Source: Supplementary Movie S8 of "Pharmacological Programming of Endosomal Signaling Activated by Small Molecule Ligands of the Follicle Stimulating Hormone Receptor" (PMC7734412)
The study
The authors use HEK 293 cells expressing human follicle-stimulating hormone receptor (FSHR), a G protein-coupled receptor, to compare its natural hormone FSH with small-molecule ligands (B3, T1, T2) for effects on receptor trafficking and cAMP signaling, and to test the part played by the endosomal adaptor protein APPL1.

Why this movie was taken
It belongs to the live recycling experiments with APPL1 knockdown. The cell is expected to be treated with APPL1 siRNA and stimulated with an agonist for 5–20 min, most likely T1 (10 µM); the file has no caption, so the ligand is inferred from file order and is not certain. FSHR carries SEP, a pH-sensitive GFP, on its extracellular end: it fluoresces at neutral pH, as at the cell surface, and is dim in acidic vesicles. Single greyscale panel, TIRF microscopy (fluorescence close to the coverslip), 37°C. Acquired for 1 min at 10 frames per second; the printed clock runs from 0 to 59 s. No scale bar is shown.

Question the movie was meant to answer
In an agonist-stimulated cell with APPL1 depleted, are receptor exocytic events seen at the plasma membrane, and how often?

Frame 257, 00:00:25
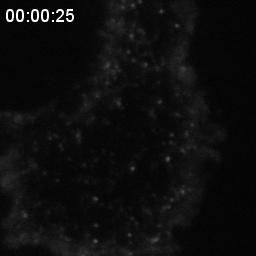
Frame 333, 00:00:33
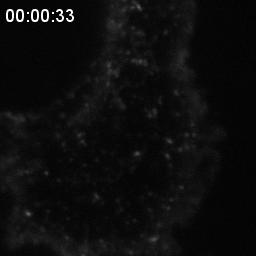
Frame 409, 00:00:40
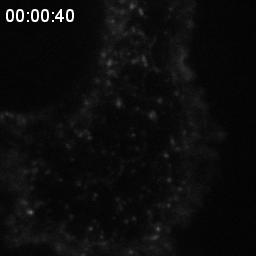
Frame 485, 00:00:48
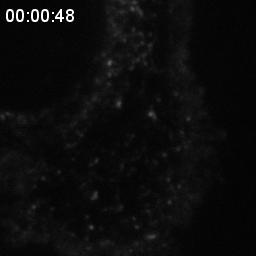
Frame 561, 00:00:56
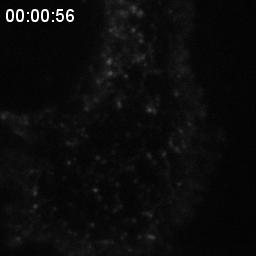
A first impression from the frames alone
One FSHR-bearing compartment near the membrane repeatedly changes form for about 30 s, with no spreading flash found at it. Seen: this body passes through a patch with a thin bridge (26–30 s), small spots (33 s), a diffuse blob (34–35 s), one rounded punctum (39–40 s), an arc (42–43 s), a head with a tail (46–48 s), a wedge (50 s) and two joined lobes (53–59 s). It stays in almost the same place while its neighbour to the upper left stays compact. Known: SEP dims in acid, so visible SEP suggests a weakly acidic lumen or continuity with the medium. Inference: this may be a live view of an FSHR sorting endosome that extends and retracts tubules without completing a carrier, a form expected if APPL1 loss stalls a late sorting step. An infolding of the plasma membrane still open to the medium is a real alternative.

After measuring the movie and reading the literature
A receptor-bearing compartment reshapes without a detected surface burst
In one drug-stimulated cell lacking the adaptor protein APPL1, one receptor-filled body near the surface kept changing shape for over 30 seconds with no burst detected, but other bodies in the same cell scored as changing more, and a clear counterpart was also seen in an untreated cell with normal APPL1.

Tests first. Whether this body is a sealed endosome, and whether APPL1 loss matters, needs an endosome marker, acid and ammonium pulses, and blinded counts in many cells. None can be done with these files, so identity and cause are untested.

What is seen. In 1 cell, 1 receptor-bearing body below the neck changes shape from about frame 256 to the end while staying within a few pixels. The first reader's sequence is right. Before it, at frames 230-244, a curved tubule comes from the lower right and joins a faint spot. From about 272 to 316 a thin arm reaches the punctum to the upper right; the path stays above background (16-20 against 8-9), then falls to 12. A nearby punctum holds its form, so focus, drift and compression are unlikely. Signal rises from 1652 to 2894, with a dip to 1696, while the cell dims; cargo, depth and lumen pH cannot be told apart.

No burst was detected: maximum 10.4, against 95 and 60 at two other sites. That is just below the listing threshold of 12 and the detector was not calibrated on the authors' events, so a weak one could be missed. In Fig. 6C, which matches this cell, no event box falls on the body by approximate mapping.

What speaks against the reading. The body ranks 12 of 44 persistent sites for shape fluctuation, 10 of 32 after filtering, and the 'compact' neighbour scores higher (4.0 against 3.3). Spots below it at frames 339-347 fade away, so a departing carrier is possible.

Other movies. Clear counterparts appear in 3 of 5 opened: both siAPPL1 movies and the DMSO cell; the FSH and T1 cells without siRNA show weaker ones. Judged by eye with one cell per condition, this cannot show or exclude a difference in frequency, but it shows that such bodies occur without APPL1 siRNA.

Explanation. A tubulo-vesicular endosome, or a few interacting ones, is the simplest inference; crowded vesicles and an open infolding remain. A stall caused by APPL1 loss is unlikely on this evidence.

Known or new. The source text read and Figs 3 and 6 deal with bursts only; its Discussion calls live imaging of such tubules challenging. The nearest opened paper shows transferrin tubules forming on and leaving early endosomes, and staying attached when fission is blocked. Primary GPCR-tubule papers could not be opened. What remains new is one live example for FSHR.

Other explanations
1. Several small vesicles crowding at one spot with no continuous membrane: about 0.23. For: two spots at f325-333, two lobes at f540-599, a faint punctum before the tubule arrives. Against: smooth arms and arcs, near-fixed centroid.
2. Plasma-membrane infolding or ruffle open to the medium: about 0.14. For: SEP is bright there with no pH explanation needed, and diffusion from the surface could refill it. Against: it brightens while the margin dims 16.8 to 10.6 (f240-590), and a tubule travels in from elsewhere. No acid pulse exists to decide.
3. Focus, drift, compression or bleaching artefact: about 0.03. The punctum about 15 px away keeps its form; no repeated frames.

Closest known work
Nearest opened: PMC3091875 (Mesaki 2011, passages read): live transferrin tubules form on and pinch off early endosomes; dynasore leaves tubules attached and impairs acidification. Same: tubules extending from endosomes. Different: transferrin/EGF not FSHR, drug block of fission, no SEP-TIRF. What is left as new: one live example of a reshaping SEP-FSHR body near the membrane.
PMC5732320 (Sposini 2017, passages read): same assay with SEP-LHR; puffs of about 1.46 s; APPL1 loss inhibits recycling and receptor accumulates in VEEs; cites others' APPL1 on tubular structures of sorting endosomes. No shape-changing body in the passages read.
PMC3924264 (Jean-Alphonse 2013/14, passages read): LHR endosomes 400-500 nm; no tubule dynamics in the passages read.
PMC7734412 (source, passages and Discussion read): same movie, bursts only.
PMC9359993 (FERARI; abstract opening only): vesicle kiss-and-run with sorting endosomes; different system.
Not available: Puthenveedu 2010 (PMC3058345) and Temkin 2011 (PMC3113693) on GPCR recycling tubules, known only through citations; these may already cover the general phenomenon.

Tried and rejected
First crop was about 20 px too low and was redone. Automated shape ranking picked margins, filopodia and clock pixels, and some remained after the interior filter. Bodies scoring 3 or more among interior sites were main 11 of 32, video7 4 of 15, video6 10 of 48, video4 7 of 13, video2 2 of 23, video1 8 of 32: no consistent excess in siAPPL1 movies, but too contaminated to use as a comparison. One interior run stopped part-way with an error. Exposure, start saturation and bleaching differ between movies, so brightness is not compared. A guessed PMC id opened an unrelated paper and another was unavailable. No tool calls remained for further tests after the first hand-in.

